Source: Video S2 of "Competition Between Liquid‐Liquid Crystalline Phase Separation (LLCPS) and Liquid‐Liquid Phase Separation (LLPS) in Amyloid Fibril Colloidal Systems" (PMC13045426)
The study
The authors make rigid amyloid fibrils in vitro from purified proteins (hen egg white lysozyme, β-lactoglobulin), change the pH slowly by dialysis, and examine how the fibrils organise into dense phases. There are no cells.

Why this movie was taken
It is a photobleaching (FRAP) test on lysozyme fibril condensates at pH 8.0 (0.4 wt % fibril solution before dye addition). Blue is thioflavin T, an amyloid-binding dye, imaged by spinning disk confocal with a 100× objective (405 nm excitation and bleaching). Single image panel, with a text legend at right. Red circle: area to be bleached, in a condensate; green square: unbleached control area in another condensate; white triangle: background control. Measured regions are 3 µm across. The legend gives 0.2 s as the time interval after bleaching; the methods state exposures of 250–400 ms. No running clock is visible in the supplied frames. Scale bar 20 µm.

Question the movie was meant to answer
What happens to the fluorescence in the bleached area over time, compared with the two control areas?

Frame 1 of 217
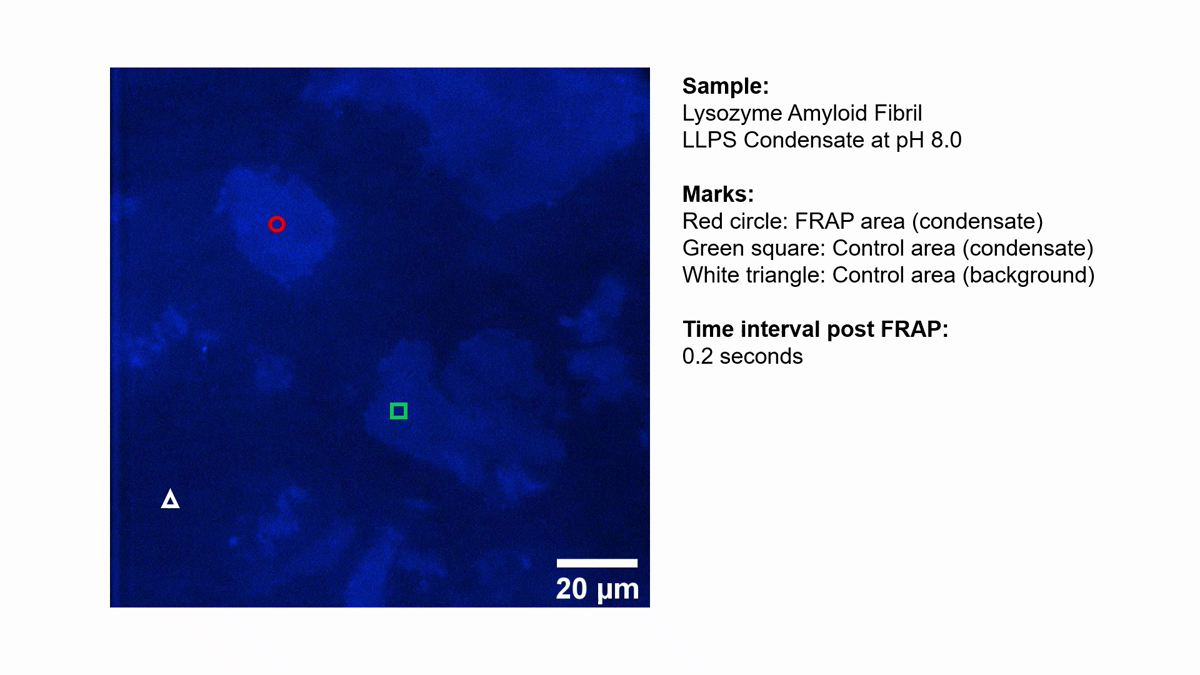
Lysozyme amyloid fibrils, stiff rods of stacked β-sheet, have here gathered into dense condensates separated by fibril-poor solution. Lysozyme is strongly positive in acid; raising the pH toward its isoelectric point (near 11) strips charge from the fibrils, so at pH 8.0 weaker repulsion probably lets attraction pull them together. Thioflavin T lodges in grooves along the β-sheets and fluoresces when its internal rotation is blocked, so its signal reports dye bound to amyloid.

The condensates stand out only modestly from the surrounding solution, which may hold some dispersed fibrils or out-of-focus signal. They have lobed, ragged outlines, and the target is roughly 25–30 µm across. A simple liquid with appreciable surface tension would round up, so these shapes suggest slow relaxation, as expected if long rods entangle or stick, though one still image cannot prove it.

Bleaching will remove the fluorescence of dye in a 3 µm spot deep inside the target. Recovery could come from intact dye arriving, either on moving fibrils or by unbinding and rebinding. It could also come from dye that was only switched off: in other work thioflavin T entered a long dark state that 405 nm light reversed (PMC11299178). Fluorescence alone will not separate these. The target looks fairly even around the marked spot, with no bleached hole evident, so this appears to be the pre-bleach state.

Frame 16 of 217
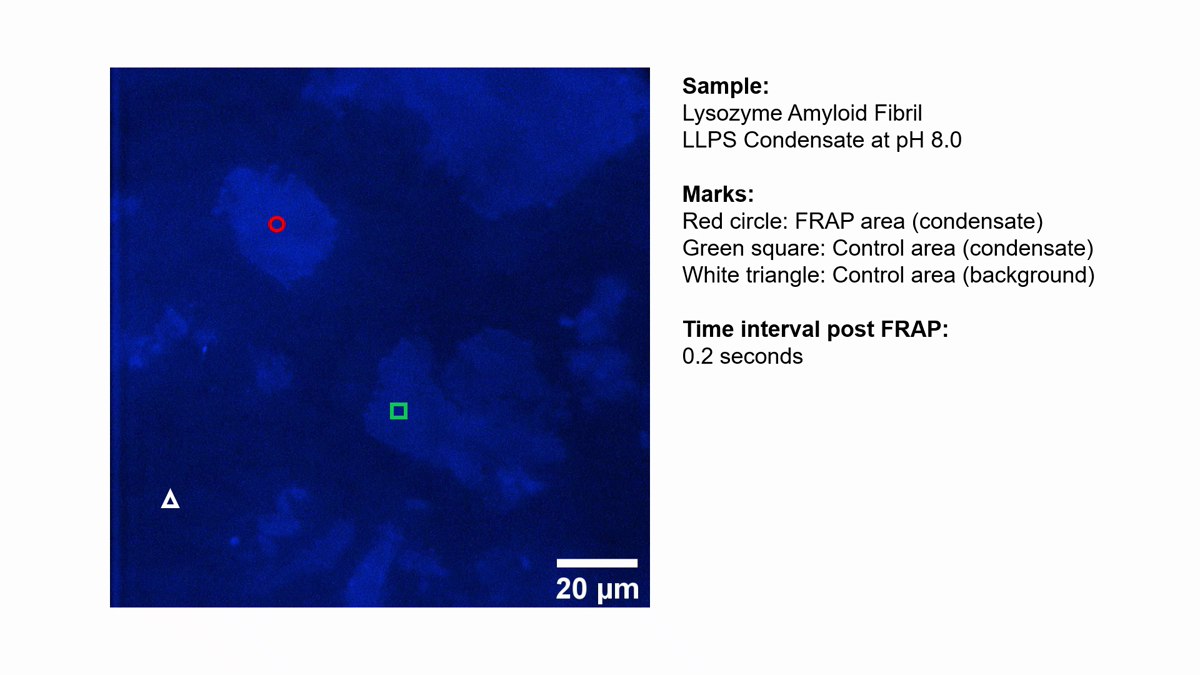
The fibril condensates hold steady over this interval. Their lobes and the gaps between them keep their places, and the target neither drifts nor rounds up. This fits rods held in a slowly relaxing, perhaps entangled network. It is weak evidence, though: each recorded image is repeated for about four frames, so at the stated 0.2 s per image only about 0.8 s has passed, and a very viscous liquid would also look still. The target's ragged margin varies no more than image noise, so fibril bundles are not seen to shift.

Thioflavin T still reports amyloid around and within the marked spot at about the same level, with no dark hole, so bleaching is not yet evident. The unbleached condensate and the background also show no lasting change, so imaging itself has not visibly depleted the dye. Fibril and dye exchange could be under way throughout, but swapping one fluorescent dye molecule for another leaves the signal unchanged; only a bleached patch would expose it.

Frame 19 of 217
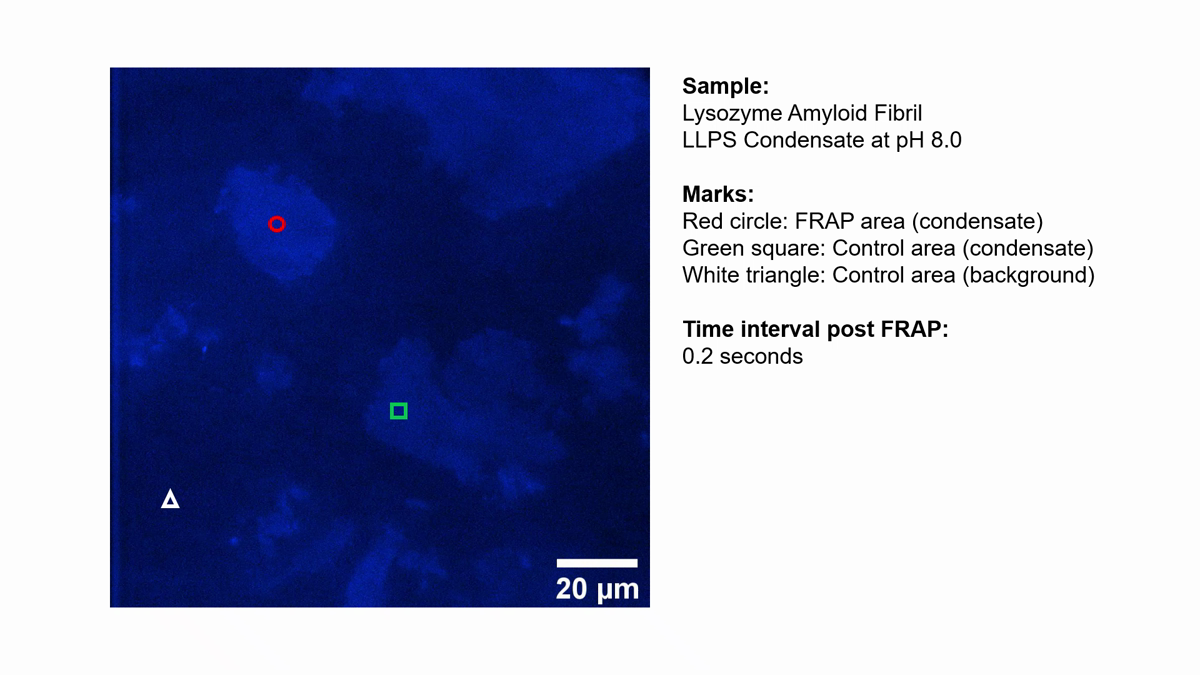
The fibril condensates did not visibly reorganise by this next recorded image, about 0.2 s later. The lobes of both the target and the control condensate keep their positions, with neither flow nor rounding. The target's side projection and lower tip look slightly different, but the margin fluctuates no more than the condensate's interior does, so this is image noise and gives no evidence that fibril bundles moved.

Thioflavin T signal is about 5% lower in the target, the control condensate and the fibril-poor solution alike, as a change in illumination or detection would produce. The marked spot keeps its level relative to the control condensate to within a few per cent, so no bleaching has occurred. Without a deficit, the images say nothing yet about how fast fibrils or dye exchange.

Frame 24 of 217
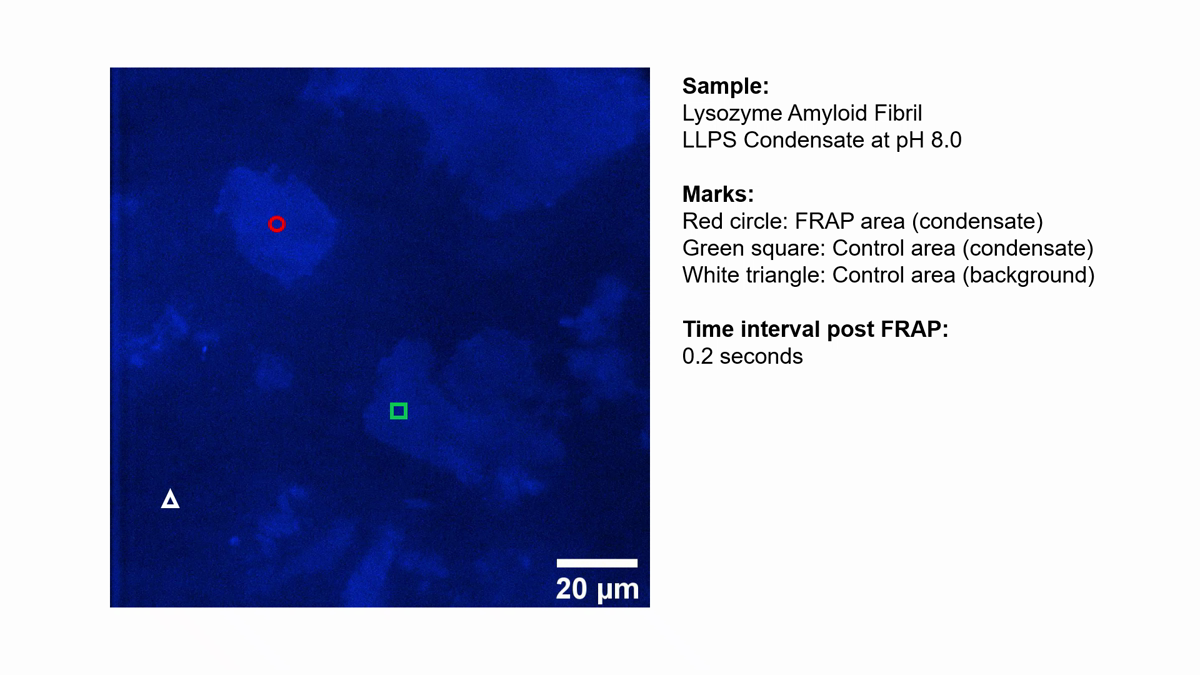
The fibril condensates again keep their lobes and gaps in place, with no flow, fusion or rounding. The target's lower tip looks more pointed than in the previous image, but its margin still fluctuates only as much as image noise allows, so no fibril rearrangement is shown.

Thioflavin T signal is about 10% higher than in the previous image in the target, the control condensate and the fibril-poor solution alike, and about 4% above its usual level. New dye binding would be expected to favour the fibril-rich phase, so a field-wide rise more likely reflects illumination or detection and should not be read as recovery. Relative to the control condensate, the marked spot stays at its starting level within a few per cent. Bleaching has therefore probably not happened yet; a shallow loss already refilled by fast dye exchange is the remaining, less likely, alternative. A real bleach should lower the target spot relative to the control condensate, and that difference is absent here.

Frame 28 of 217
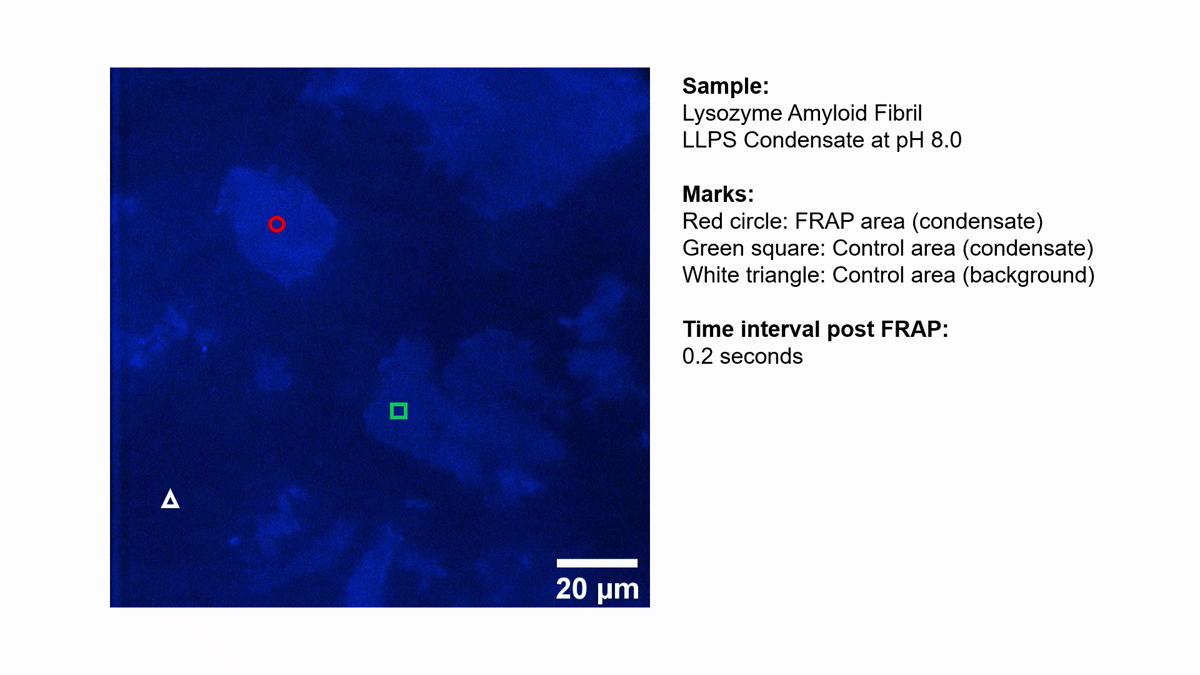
The fibril condensates did not visibly change over these four frames. The target and control keep their lobes and the gaps around them, with no flow, fusion or rounding, and the slight differences along the target's margin are no larger than those seen before. The small field-wide rise in thioflavin T signal noted earlier has not continued, which fits a fluctuation in illumination or detection rather than progressive dye binding.

The marked spot still matches the surrounding fibrils, so there is no bleached deficit from which to read recovery. The scale of possible exchange matters here: free dye, a small molecule, should cross a 3 µm spot in milliseconds, whereas long fibrils in a crowded phase would probably need seconds or far longer. A lasting hole would therefore point to slow fibrils that hold their dye tightly, but its absence cannot show that the fibrils are mobile, particularly while bleaching itself remains unconfirmed.

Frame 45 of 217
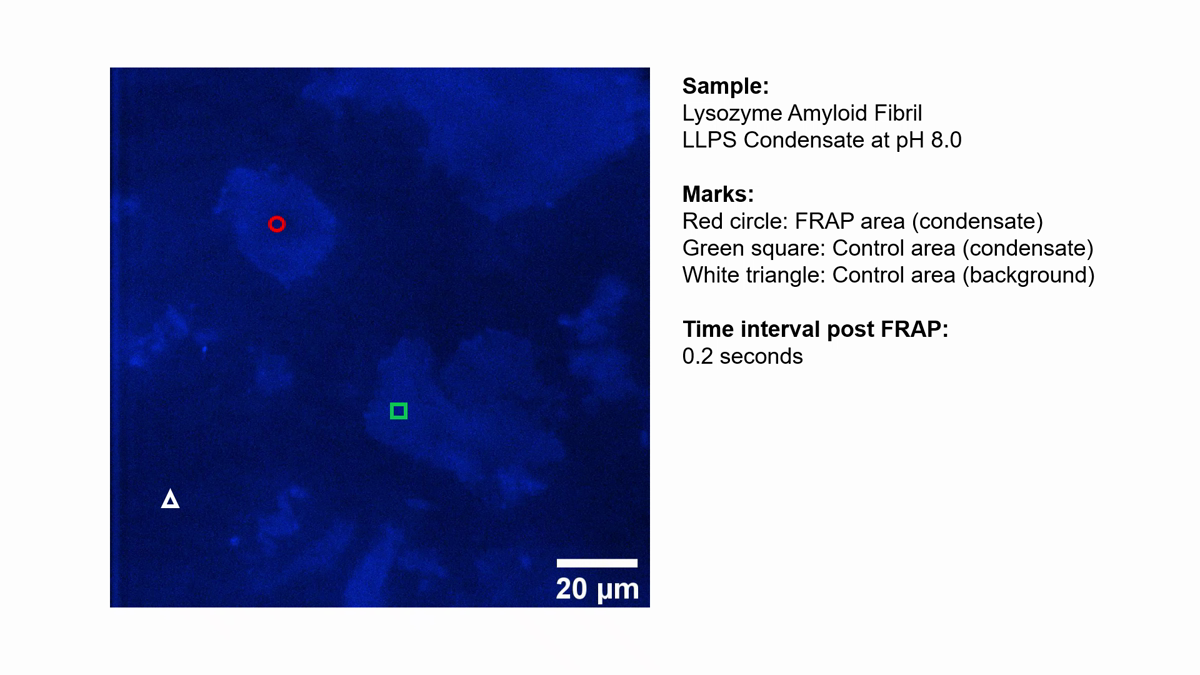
Thioflavin T has now been bleached in the target condensate. Its signal stayed even through most of the interval, then fell from one recorded image to the next. The marked spot lost nearly 30% of its brightness, roughly two thirds of its excess over distant fibril-poor solution, while the control condensate and distant solution kept their level. That local, sudden loss fits light removing the dye's fluorescence, and makes my earlier alternative, a bleach already refilled by fast exchange, unlikely. The target's outline is unchanged, so the fibrils probably remain in place carrying bleached dye; dispersal or melting would be expected to disturb the margin.

The dim zone is centred on the spot but spreads well beyond the 3 µm ring. Its core is about 11 µm wide at half depth, and the loss is somewhat deeper on the condensate's far side from the small projection. A shallow tail reaches the rims, which lost about 8%, and the nearby solution, which lost about 6%. Light may have spread or scattered around its focus, or bleached and intact dye may have exchanged before this image; one post-bleach image cannot separate these. Recovery has not been shown yet. Its pace, and whether the dim zone fills inward from its edges, will be the test of exchange.

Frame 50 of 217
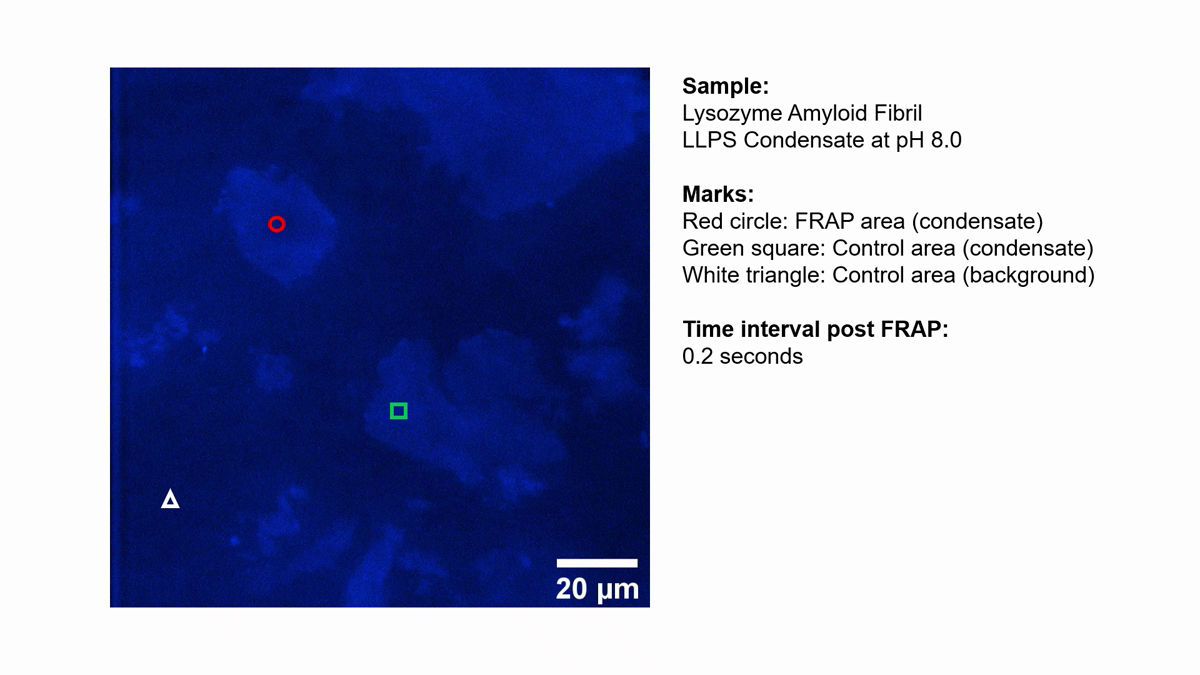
The bleached fibrils have not yet measurably regained thioflavin T signal. The dim zone persists around the marked spot and toward the condensate's far side, with soft edges and no inward filling. It may be marginally shallower at the centre, but all regions brightened by about 4% together, so this cannot be counted as recovery. The control condensate shows no matching hole.

This is the next recorded image, so at the stated 0.2 s the deficit has lasted only about that long. Freely diffusing dye should cross even this wider zone, roughly 11 µm, in tens of milliseconds, so most of the dye is probably held on fibrils, with repeated binding slowing its spread. The fibrils would then have to move little themselves, which fits the unchanged lobes, although 0.2 s is far too short to call them immobile. The zone's breadth also slows refilling, because intact dye must come from farther away, and bleaching above and below the optical section could deplete nearby sources too.

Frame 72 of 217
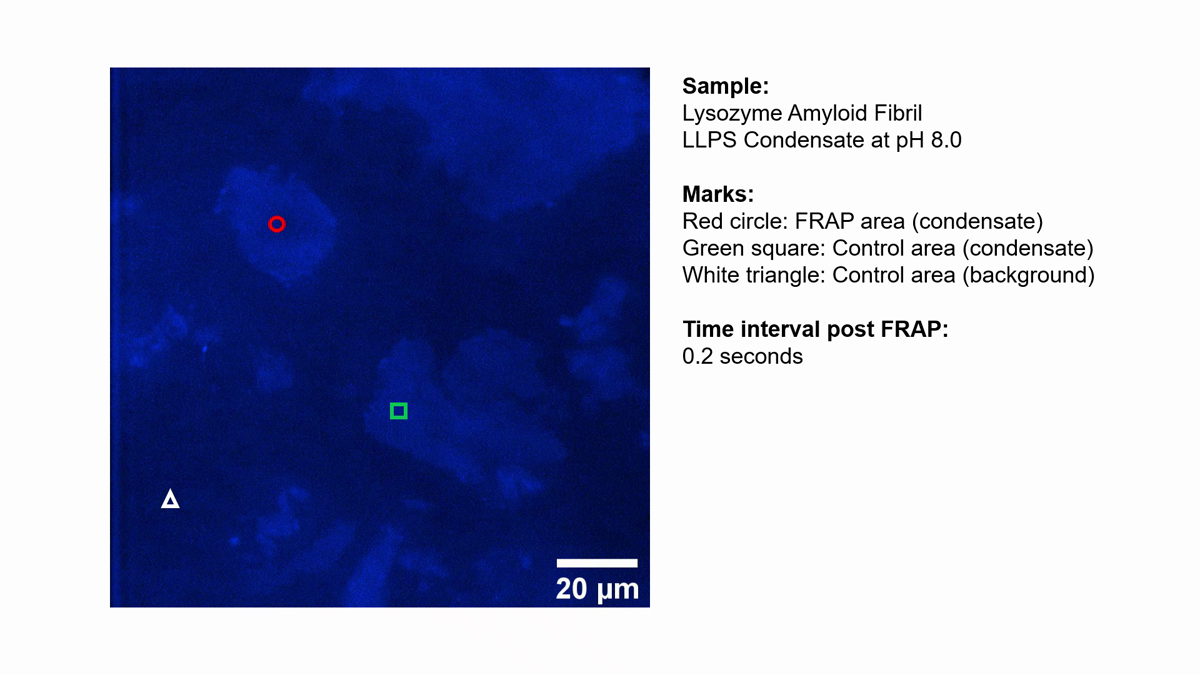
The bleached condensate has begun to regain thioflavin T signal. About 1.2 s after bleaching, at the stated 0.2 s per recorded image, roughly 15% of the loss has returned in and around the marked spot. The gain is too small to see in any single image and emerges only relative to the control condensate, which shows no decline. The zone around the spot and toward the far side therefore still looks dim, with brighter rims.

The signal returned in the centre, the outer target and the nearby solution together, with no front moving inward. The target's summed signal also rose, so dye merely shuffled within it is not enough. Unbleached dye could be arriving from the solution or from above and below, binding as bleached dye leaves, or dye pushed into a temporary dark state could be switching back on. Fibrils carrying dye inward should instead fill the edges first. The target keeps its lobed shape, so the fibrils show no flow on this timescale.

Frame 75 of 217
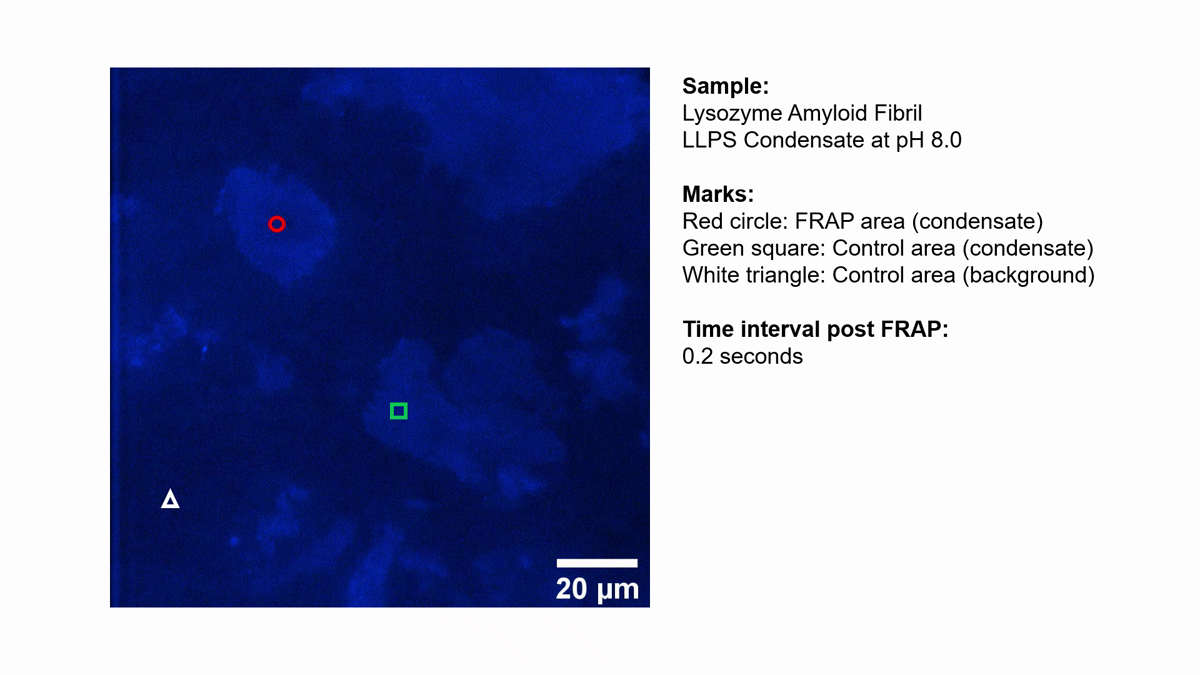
The bleached condensate did not measurably regain more thioflavin T signal in this next recorded image, about 0.2 s later at the stated spacing. Signal is 5–8% lower in the target, the control condensate and the fibril-poor solution together, so this is the field-wide flicker and no further loss from the target. The dim zone still surrounds the marked spot and extends toward the far side, the rims remain brighter, and both condensates keep their lobes.

One dye property complicates any reading of slow return. If binding sites greatly outnumber free dye, each molecule could unbind quickly yet be recaptured nearby, so intact dye would spread slowly through stationary fibrils. The large remaining deficit therefore argues against rapid mixing of the fibrils, which would carry bound dye with them, but it cannot tell tight binding from repeated recapture.

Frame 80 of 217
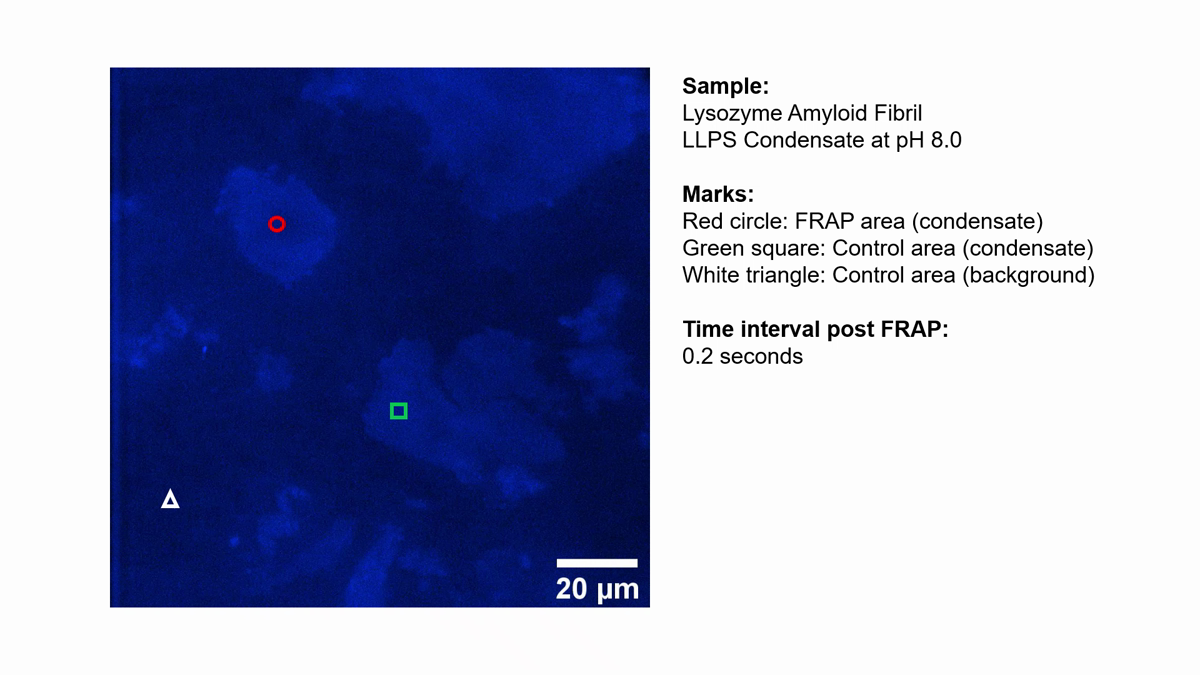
The bleached fibrils keep the small return of thioflavin T signal seen earlier, with no clear further gain in this next image. Signal rises by 5–9% in the target, the control condensate and the fibril-poor solution together, so this is the field-wide flicker seen before. Within the target, the zone around the marked spot and toward the far side remains dimmer than the rims. Both condensates keep their lobes, and their margins vary no more than noise.

About 1.6 s has passed since bleaching at the stated 0.2 s per recorded image. The true time may be longer, since the stated 250–400 ms exposures would not fit within 0.2 s; exchange would then be slower still. Roughly 15–20% of the loss has now returned, and the large remainder fits dye retained or repeatedly recaptured by poorly mobile fibrils.

